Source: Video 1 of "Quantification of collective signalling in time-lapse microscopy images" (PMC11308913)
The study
A tutorial on measuring ERK activity in single cells of a flat, confluent layer of wild-type human mammary epithelial cells (MCF10A), and on using a program, ARCOS, to look for groups of neighbouring cells active together ("collective events", CEs).

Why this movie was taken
It is the tutorial's example data set, with the analysis drawn on it. Cells are in starving medium with no added stimulus. They carry a nuclear H2B marker (used for segmentation and tracking, not shown as its own panel) and ERK-KTR, a reporter that moves from nucleus to cytosol when ERK is activated. Left: raw ERK-KTR in grey. Middle: cell-by-cell outlines (probably from the segmentation) coloured by ERK activity, dark purple low to yellow high. Coloured dots in both probably mark cells assigned to a CE, one colour per event. Right: plot that fills in over time, Y position against hours; each line is one cell while in a CE. One frame per 5 min, about 25 h, clock in HH:MM. Scale bar 50 µm; field about 333 µm wide.

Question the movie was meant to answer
When and where is ERK active in the layer, and is activity in neighbouring cells grouped in space and time?

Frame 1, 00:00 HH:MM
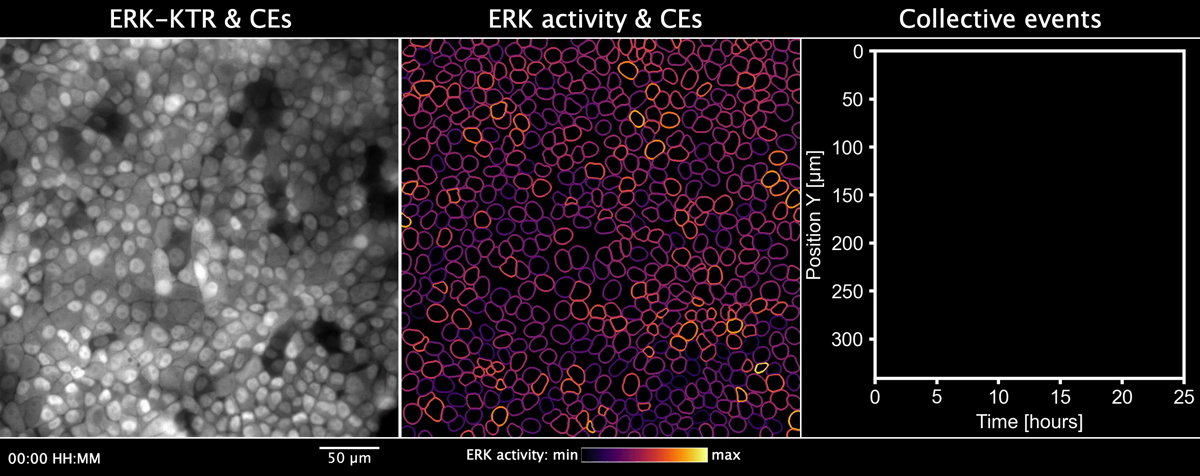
This is a confluent MCF10A epithelium, in which each cell runs its own EGFR-Ras-Raf-MEK-ERK cascade but can also influence its neighbours. The reporter reads the cascade's output: active ERK phosphorylates ERK-KTR, favouring export from the nucleus, and when ERK falls the reporter is dephosphorylated and returns. Each cell therefore reports through its nucleus-to-cytosol balance rather than its total brightness, which mostly reflects expression; the dark patches still contain faint nuclei, so they are probably weak expressers rather than holes.

In other work on this line, ERK fires in short pulses, and dying cells can trigger outward waves as neighbours shed EGFR ligands by metalloprotease cleavage and activate the next cells. With no stimulus added in starving medium, the experiment asks whether such spontaneous grouping arises here.

The layer now sits at low to intermediate ERK activity, with most nuclei brighter than their surrounding cytosol. Cells are not uniform, though: a minority show high activity, some isolated and some in loose clusters near the upper middle, right edge and lower right. No cell is marked as part of a collective event and the plot is empty. One time point cannot show whether these clusters share a signal or are firing together by chance.

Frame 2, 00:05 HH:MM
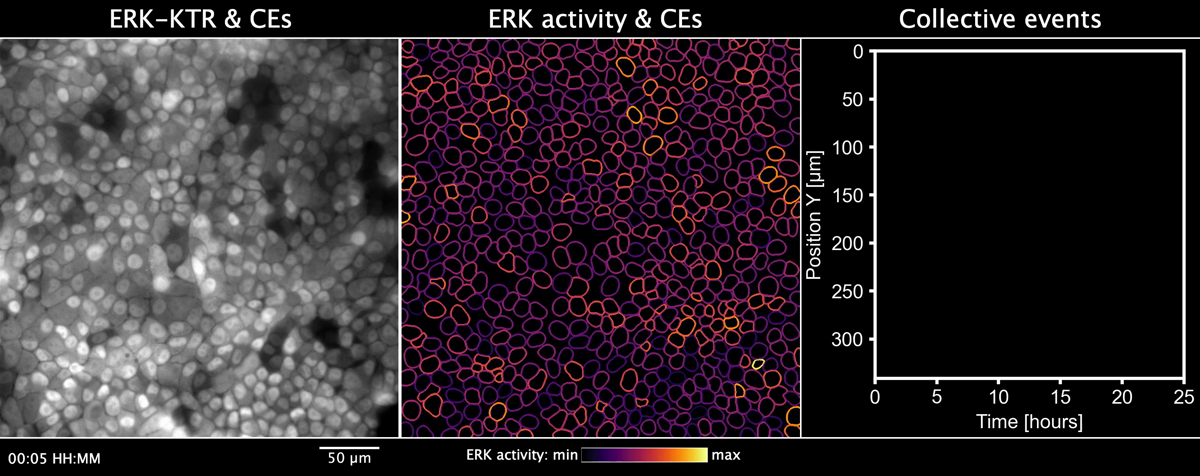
The epithelium held its ERK pattern over these five minutes. The same minority of cells remains active, including the loose groups at the upper middle, right edge and lower right, and their neighbours stay low to intermediate. In the raw reporter, most nuclei are still brighter than their cytosol, and no cell shows a clear shift of ERK-KTR in or out of the nucleus.

That persistence suggests the differences between cells are real signalling states rather than measurement noise. It also fits other work on this line, where ERK pulses last roughly tens of minutes, so an active cell should often still be active one frame later. Steady expression or cell-shape differences that bias the readout could look the same until these cells are seen to switch off. Activity has not visibly spread from any group to its neighbours, and no collective event is marked, so there is still no evidence that the clustered cells share a signal.

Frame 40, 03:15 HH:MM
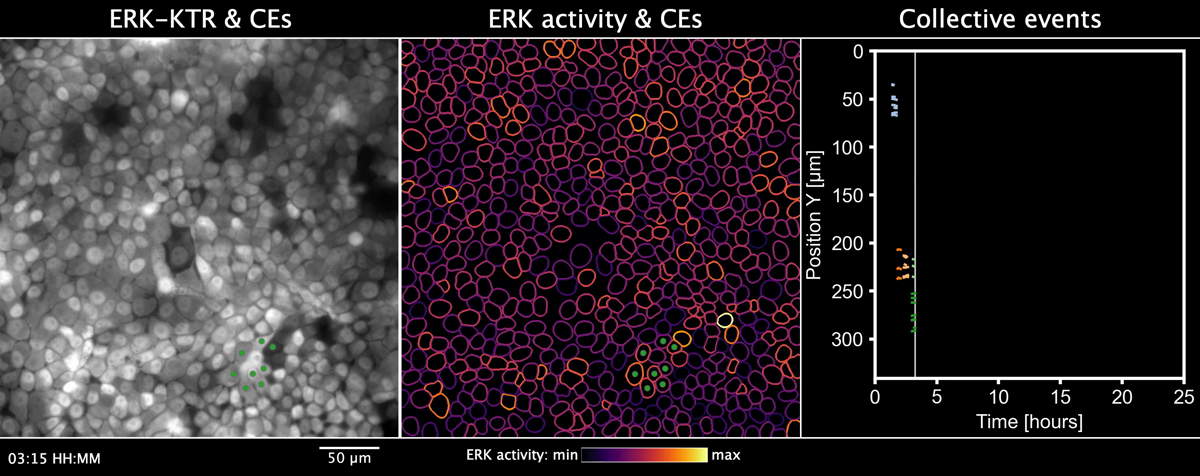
The layer has started producing small, brief collective ERK events without added stimulus, several of them around cells that look as if they are dying. The first, seven cells near the upper right, ran from 01:25 to 01:45 around a cell that brightened as they fired and had contracted into a compact, blurred body by 02:25. Six cells at 02:25 flank a bright spot at the edge of the dark lower-right patch that is speckled by 02:45, and about eight neighbours at lower right now ring a bright haze that appeared among them at about 03:00. Contraction and speckling fit apoptosis or extrusion, so local release of EGFR ligands by or around a dying cell is a plausible trigger. No marker reports death, however, and chance overlap of pulses remains possible for the smallest groups. Each event lasts under an hour, as expected for ERK pulses.

Many marked cells show only intermediate activity, so the detection probably scores rises above each cell's own baseline.

The initial lower-right cluster largely faded by about 01:10, supporting transient signalling. One small cell there stayed near maximum until 03:10, when its outline is lost, and a larger cell about 45 µm away is now near maximum. Such readouts may reflect sustained ERK or measurement bias.

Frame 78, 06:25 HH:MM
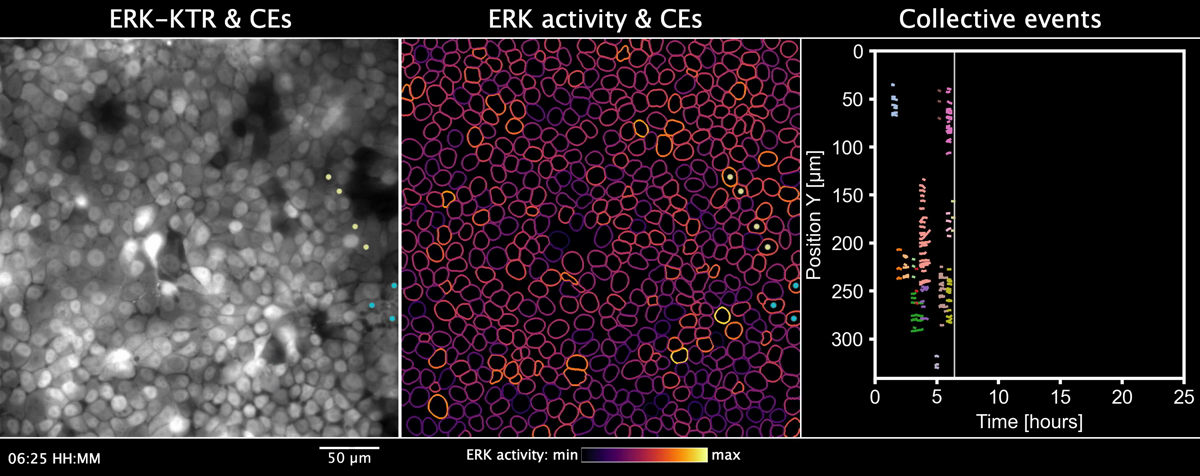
The layer has moved to larger, stronger collective ERK events, and the big ones form around cells that contract or turn speckled. At 03:40, 16 cells around the dark central cell, a weak expresser with a visible nucleus, rose together; by 03:55, 26 were marked, several near maximum and with dark nuclei. The bright cell flanking it turned granular as they fired, but only by about 04:15 had it pulled up into a compact body trailing a thin strand. By 04:20 only four cells remained marked, and by 04:50 the area was back to baseline, so ERK pulsed although the body stayed. About 15 cells followed at lower right at 05:20, partly adjoining the 03:15 group, around a bright cell that then blurred out of focus. At 05:50 large groups at upper right and lower left, plus a small central one, began firing together. Five cells beside a newly speckled body at lower left became 14 by 06:00, and most had switched off by 06:25.

Such compact patches, rising from mostly low cells, are hard to explain by independent pulses and favour a local shared signal. EGFR ligand shed early in a cell's death or extrusion, before it rounds up, is the likeliest source, though nothing here reports death directly. The larger near-maximum cell at lower right stays high regardless, favouring measurement bias or an independent state.

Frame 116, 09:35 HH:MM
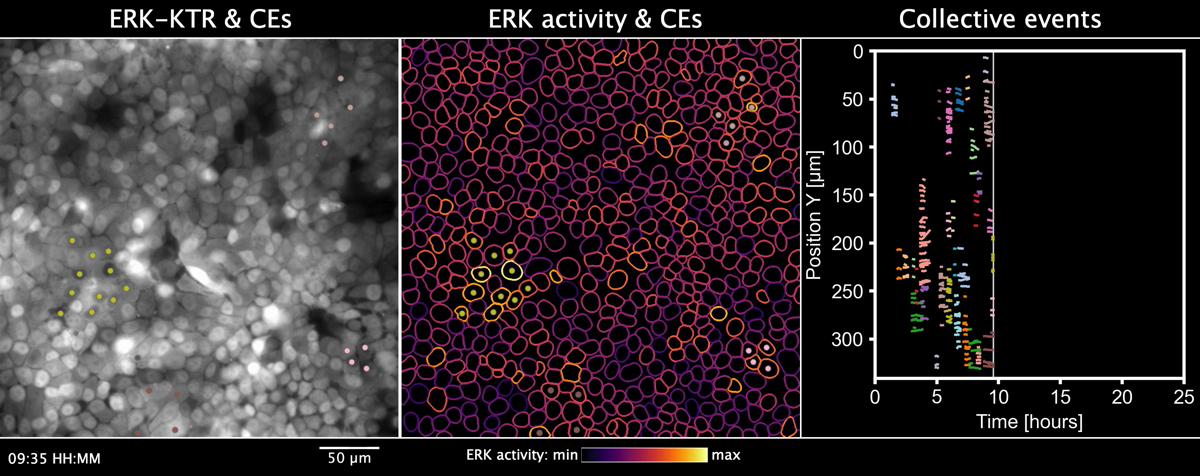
The layer keeps producing separate, short-lived ERK events, and the same cells can fire twice in quick succession. At lower right, 15 cells were active at 06:40 around bright, blurred cells. None was still marked there at 07:00, yet at 07:15 eight of the same cells were firing again as a bright body rounded up among them. Their two peaks were about 40 minutes apart, with most falling clearly in between, so feedback lets a cell reset and respond again within an hour. Two local ligand releases probably drove the two pulses. The upper-right region also fired again, with 13 cells marked at 09:10 but only five by 09:35, about three hours after its 05:55 event.

Left of the dark central cell, about a dozen cells are now active. Most were low to intermediate at 09:05; two had nuclei darker than their cytosol by 09:25, so ERK-KTR has visibly left the nucleus. A bright haze has appeared among them over the same minutes, fitting a cell rounding up or leaving the layer and causing local EGFR ligand release, though death is not shown.

The bright bodies just left of the central cell persisted through most of this interval without an event centred on them, so old remains alone do not seem to excite neighbours. The bright spindle-shaped cell on its other side stays intact and may be a living high expresser.

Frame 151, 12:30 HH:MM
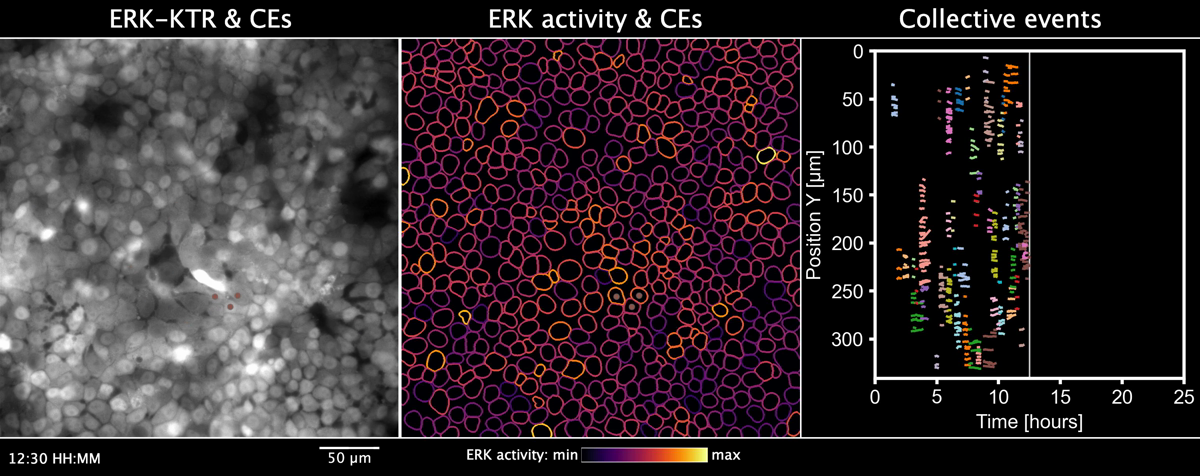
The layer keeps firing local ERK events, and their link to cell death is stronger. Right of the dark central cell, about six cells activate around a bright, speckled spot at 10:30–10:40. By 11:30 it has broken into scattered specks, with another small group around it. From 11:40 activity starts beside these specks and shifts to surround the bright spindle-shaped cell next to the central cell: 18 cells are marked at 12:15, some with clearly dark nuclei, while the spindle itself brightens and thickens slightly. Fragmentation fits apoptosis; dying or neighbouring cells probably shed EGFR ligand, and the spindle-shaped cell may have become a second source. Specks also appear at 10:05 where the 09:35 group had fired, and within the lower group at 11:00.

The upper-left cells hint at relay. A strong group at 10:00–10:20 is followed by one beside it at 10:30, whose active zone moves into the corner by 11:00–11:30 under one event label, while the cells behind switch off. That could be a short-range wave, but a wrinkled bright body at the second site and a bright streak near the corner are visible by 11:00, so successive local sources may explain it equally well.

By 12:30 only three cells remain marked, so these events ended locally rather than sweeping the layer.

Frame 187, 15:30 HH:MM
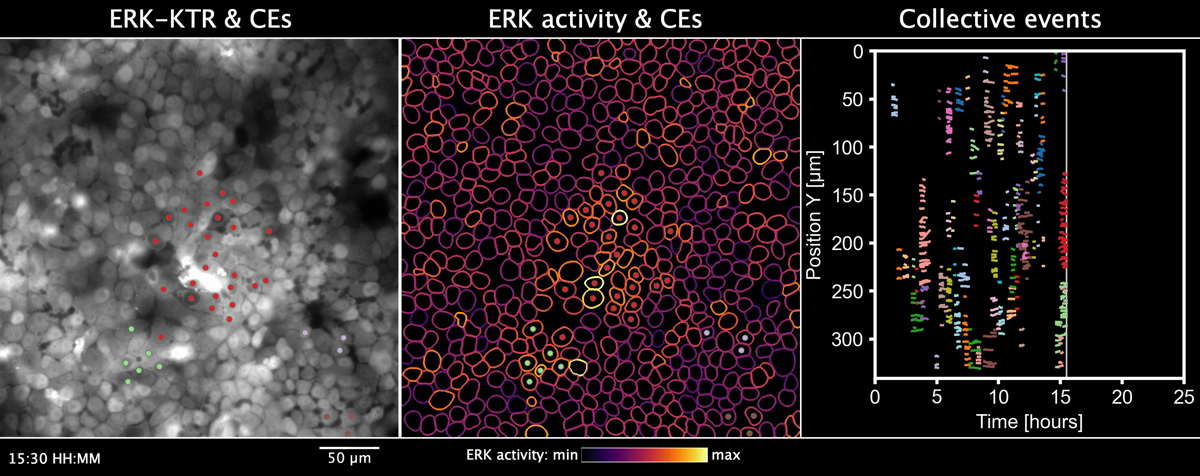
The layer now gives its clearest sign so far of an outward ERK wave, centred on dying cells beside the dark central cell. The bright spindle-shaped cell becomes lobed from 12:45 and breaks into specks around a remaining round body by 13:30, fitting apoptosis. Its neighbours had already fired around 12:15, half an hour before it lost its shape; only groups of three are marked near it at 12:50 and 13:35. That order suggests that ligand release belongs to an early step of death, and that fragmentation adds little.

At 14:55 bright material suddenly extends from the remnant along the edge of the adjoining cell, and three cells beside it are marked in the same frame. Seven are active within about 50 µm at 15:00, 16 at 15:05 and 29 at 15:20, out to about 80 µm, several with dark nuclei. The new material probably belongs to a second cell beginning to contract, so this wave has its own trigger. Staged ligand shedding from cell to cell probably carries it outward.

A lower-left group also shifts toward the centre under one event label while the cells behind it switch off, supporting relay. The upper-left cells fired again at 13:30. No cells were marked from 13:45 to 14:30, so collective activity comes in episodes.

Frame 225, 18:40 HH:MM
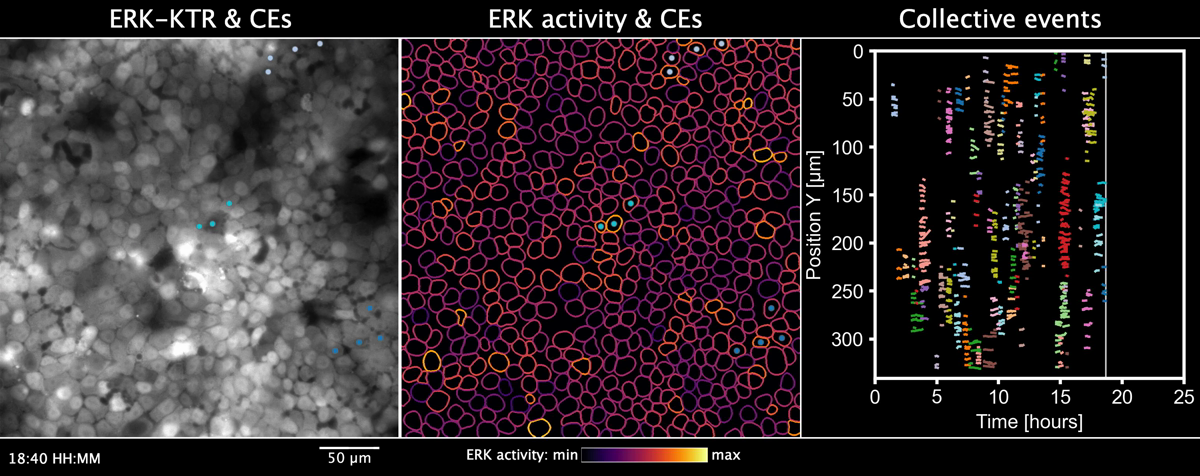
The layer resets quickly after the large wave, then fires again from several separate sites. By 15:50 no cells are marked, and most of the central group is back near baseline by 16:00. Beside the fragments, a second bright cell pulls up into a compact body with a tail between 15:35 and 16:00, after the wave has peaked, repeating the order seen around 03:40; it then blurs and fades by 17:45. The bright remains therefore do not hold ERK on; ligand release is probably brief, or feedback damps the response.

At 17:05 groups at upper left, upper right and lower right fire together, too far apart to be one wave. The upper-right group widens by only about one cell by 17:35, so it does not show relay. In the upper-left group the first cells are marked at 16:50, a bright rim appears beside a dark rounded space at 17:10, and this condenses into a compact body by 17:20. Signalling again seems to precede visible rounding or extrusion, though death is not resolved.

Cells near a speckled spot to the right of the bright bodies fire from 17:45, and the active zone shifts about 40 µm up and left by 18:25; another group fires left of the central dark patch at 18:00. Some lie in territory activated at 15:30, so that patch recovers within about two and a half hours. By 18:40 only small groups remain marked.

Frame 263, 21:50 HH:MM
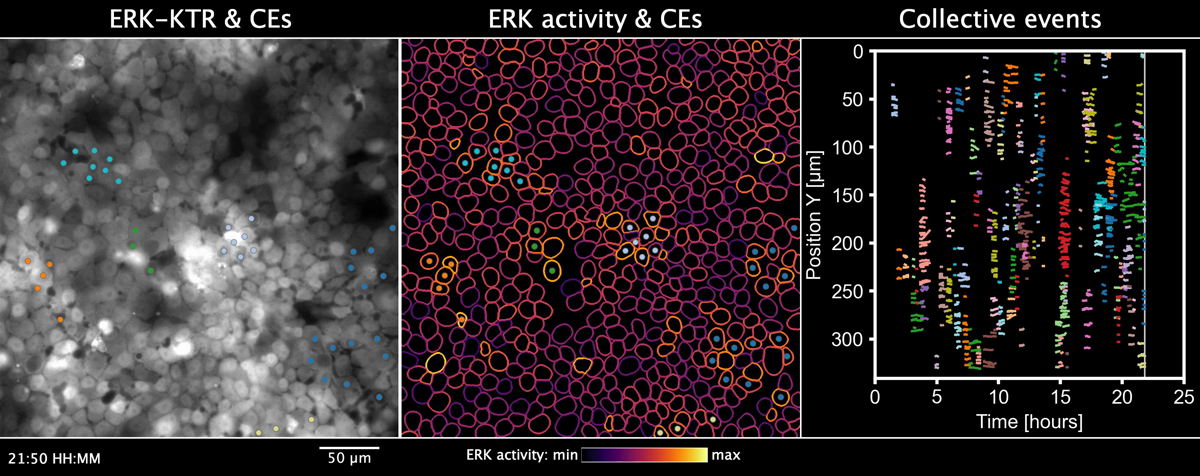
The layer is now firing without pause, from several sites at once. At 18:45 three cells are marked beside a freshly wrinkled bright body above the central dark patch; by 19:05 there are 17, several around a second haze about 40 µm away, and by 19:25 that event is over. An overlapping group fires at 20:40, so ERK in that neighbourhood can re-pulse within roughly 1.5 hours, though the same cells may not all have refired.

That second activity belongs to one event running from 19:25 to beyond 21:50, but its active cells shift down, back up, then down-left. Repeated local ligand release, linked by the detection, probably explains this better than one smooth wave. At the right edge, the group marked at 18:40 is replaced five minutes later by seven different cells some 60 µm further up under the same label; so large a jump in one frame suggests two linked sites rather than relay. Right of the central patch, 13 cells fire around a bright body at 20:30.

A large, persistently high lower-left cell rises further when its neighbours fire at 19:35–19:45, suggesting an elevated baseline that still responds. By 21:50 several distant groups are active, including seven cells around a bright spot right of centre, possibly another dying cell, and a broad one of 15 at right and lower right, so several sources probably operate in parallel.

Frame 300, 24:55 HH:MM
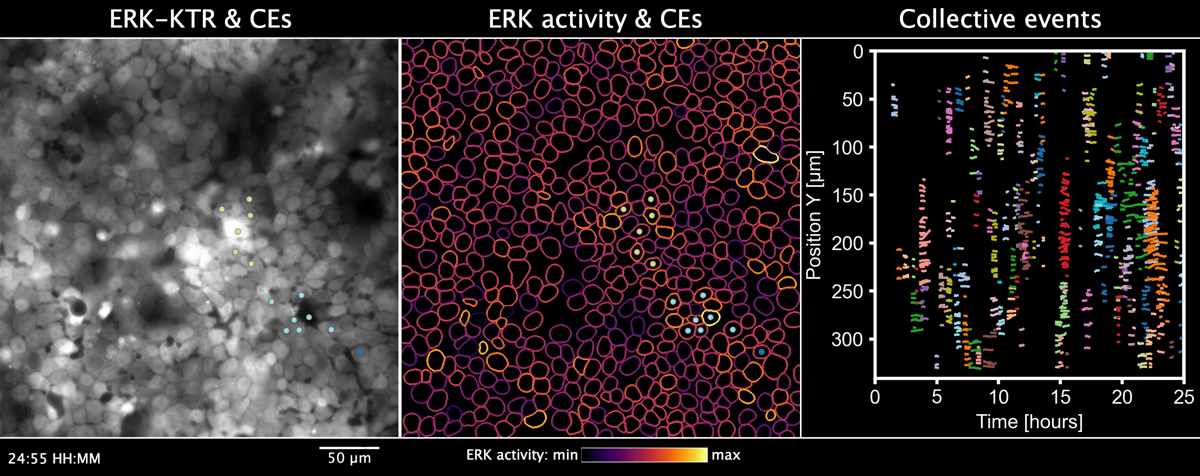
The layer now gives its best evidence for travelling ERK waves. Four active cells near the left edge at 21:50 became 22 by 22:20 and 25 by 22:30, with activity reaching some 80 µm inward. By 22:50 it had moved past the lower side of the central dark patch while the starting cells switched off, its centre having advanced about 65 µm in an hour. Only the lower flank remained at 23:20, and the wave was gone by 23:55. An advancing front with recovery behind it fits EGFR-ligand relay better than one shared release.

The group around the bright spot right of centre also opened into a ring by 22:15, as the spot swelled into a round body that fits a dying cell, then broke into outer fragments. One met the left wave below the dark patch at 22:50. Neither was marked there by 23:20, possibly because cells on both sides were briefly refractory.

Smaller events followed. From 24:30 cells around the same round body fire again, nearly three hours on. At 24:45–24:55 others fire around fresh bright specks beside a dark, weakly expressing cell at lower right, which is itself marked as active. Across the day, unstimulated ERK activity was thus often grouped locally and briefly; cell death is a plausible trigger for many events, not proven for any.

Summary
This unstimulated epithelium behaves like an excitable sheet: cells mostly rest at low to intermediate ERK activity, and local patches fire together and then reset. Active ERK drives ERK-KTR out of the nucleus, and several firing cells showed clearly dark nuclei. At 00:00 there were only scattered active cells. Small groups appeared from 01:25, and 26 cells around a weakly expressing central cell were active by 03:55, returning to baseline by 04:50. Activity came in episodes, with no marked cells from 13:45 to 14:30 or from 15:50 to 16:30, and became continuous from 16:50. Many larger events surrounded a cell that contracted, rounded up or broke into specks. Beside the central cell, ERK activity spread outward from 14:55 to 15:20 as a second dying-looking cell began to contract. The clearest travelling wave crossed from the left edge between 21:50 and 22:50, recovering behind its front. In other work, spontaneous death in serum-starved MCF10A layers is followed by similar ERK waves, and ADAM17 and EGFR carry the ERK waves that oncogene-expressing cells send to their neighbours (PMC7498266). Such ligand relay probably explains many of these events, but the movie measures neither ligand, receptor nor death.

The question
The movie answers partly. ERK activity is often grouped: neighbours fire together for tens of minutes, at many sites and in irregular episodes, as the 03:45, 05:55 and 15:30 frames and the plot show. Outward or travelling activity is best supported at 14:55–15:20 and 21:45–23:20; the 10:05–11:30 sequence may be several local sources. Isolated active cells persist throughout, so grouping is not universal. Many marked groups have only three cells, such as several around 13:00, and could be chance overlaps; randomised tracks would be needed to judge them. Long events that jump between sites, as at 18:40–18:45, may be separate sources joined by the detection. The plot shows only cells already assigned to events and omits X position, so it cannot establish clustering by itself. The triggers remain unproven.

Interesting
First, neighbours fired before the presumed dying cell visibly collapsed: at 03:40 versus rounding by 04:15, at 12:15 versus lobing from 12:45, at 14:55 versus rounding by 15:45–16:00, and at 16:50 versus a compact body by 17:20. The signal may belong to an early step of death rather than to fragmentation; in human colon monolayers, caspase inhibition does not prevent such waves (PMC9499537). Confidence in the order is moderate, in the cause low; image caspase and membrane-integrity reporters with ERK-KTR, and block metalloproteases.

Second, eight cells at lower right fired at about 06:40 and again at about 07:15, with peaks some 40 minutes apart, so any refractory period is short. Yet two active zones that met at 22:50 were unmarked there by 23:20. Confidence is fairly high for refiring, low for blocking; deliver paired optogenetic pulses at varied intervals.

Third, a few cells stayed highly active for hours while neighbours cycled, and a large lower-left one rose further at 19:35–19:45. They may have altered feedback or receptor levels, or a biased nuclear-to-cytosol readout. Confidence in persistence is fairly high, in cause low; stain phospho-ERK, use a FRET sensor, and add a MEK inhibitor.

